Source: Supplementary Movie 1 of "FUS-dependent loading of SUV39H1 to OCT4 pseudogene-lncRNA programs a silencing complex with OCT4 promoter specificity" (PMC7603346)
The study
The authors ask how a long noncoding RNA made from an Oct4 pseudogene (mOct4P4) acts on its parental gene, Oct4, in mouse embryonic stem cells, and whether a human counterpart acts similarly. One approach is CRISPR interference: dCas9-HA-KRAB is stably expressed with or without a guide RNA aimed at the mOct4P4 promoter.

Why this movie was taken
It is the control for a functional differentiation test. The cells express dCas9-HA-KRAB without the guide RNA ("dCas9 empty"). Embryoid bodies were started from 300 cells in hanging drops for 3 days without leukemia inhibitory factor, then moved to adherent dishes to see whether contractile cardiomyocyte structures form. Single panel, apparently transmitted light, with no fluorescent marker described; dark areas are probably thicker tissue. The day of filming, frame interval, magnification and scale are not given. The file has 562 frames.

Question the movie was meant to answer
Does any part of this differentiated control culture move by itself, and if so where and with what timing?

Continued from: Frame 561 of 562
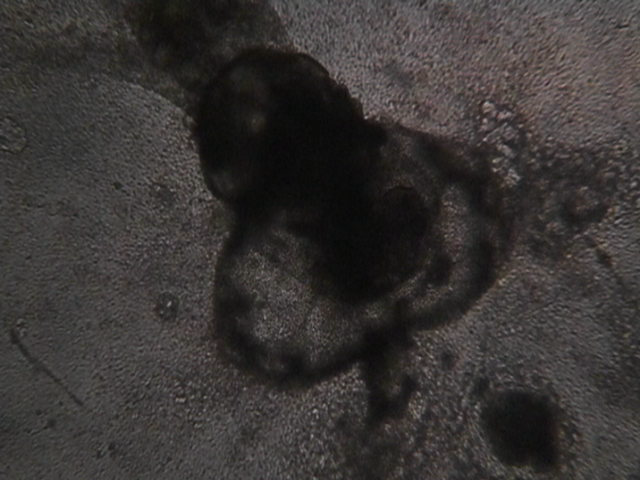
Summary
This embryoid body beats rhythmically, most strongly where its dense core meets two cyst-like lobes. From other work, stem cells without leukemia inhibitory factor can form cardiomyocytes. Pacemaker-like cells fire spontaneously, gap junctions spread the signal, and calcium makes sarcomeres shorten; calcium removal and elastic tissue restore the shape.

Fifteen beats occur, peaking at frames 21, 61, 97, 137, 171, 208, 245, 282, 321, 359, 399, 438, 475, 513 and 552. In each, the rounded lobe and lower core pull away from the smaller cyst's outer wall, by about a twentieth of the lobe's width, and return. A beat lasts about six or seven frames, with a three-frame rise and a slightly slower fall, and the tissue is still for the rest of the cycle. Brief slides near frames 30 to 34, 211 to 220 and 509 to 523 move everything together and are not contraction. The overall architecture does not change. No marker shows that the moving cells are cardiomyocytes.

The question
Yes, part of this control culture moves by itself. The largest motion is in the lobe, the lower core and the streaked border with the larger cyst. The core's far end and the cyst walls move much less and partly outward, as if displaced by tissue shortening inside. The outgrowth, rounded cells and separate aggregate do not beat.

Beats are 34 to 40 frames apart, with a mean of 38 and a standard deviation of about 2, and none is skipped. The frame interval is unknown, so the true rate is too. If the recording ran at 25 to 30 frames per second, it would be about 40 to 47 beats per minute, close to the 43 reported for one preparation of mouse stem-cell cardiomyocytes [PMC4575154]. In the companion movie of cells with the guide RNA, no repeating local movement is detectable, but one culture of each kind cannot establish a difference.

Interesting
First, every beat follows the same order. The border with the larger cyst moves first, the lobe about half a frame later, the lower core about one frame later, and the smaller cyst's upper wall about one and a half frames later. The order is clear; its cause is not. The pacemaker may lie near that border and the impulse spread from it, or force may simply reach stiffer tissue later. Calcium imaging at high speed, with and without a contraction blocker such as blebbistatin, would separate the two.

Second, the beating tissue lies beside the cysts. Signals from extraembryonic endoderm raise the share of mouse embryoid bodies that form beating areas [PMC2958120], so endoderm in the cyst walls, if present, may have favoured nearby heart muscle; alternatively, the thin walls just yield more easily. I am sure of the site and unsure of the cause. Staining sections for cardiac troponin T and endoderm markers would test this.

Third, neither the outgrowth nor the separate aggregate beats, in this rhythm or visibly in any other. They may lack muscle, or hold muscle that is uncoupled or firmly anchored. Troponin T and connexin 43 staining would help, and an HCN-channel blocker would test whether the rhythm depends on pacemaker current; ivabradine slowed beating in HCN4-overexpressing mouse stem-cell cardiomyocytes [PMC4575154].

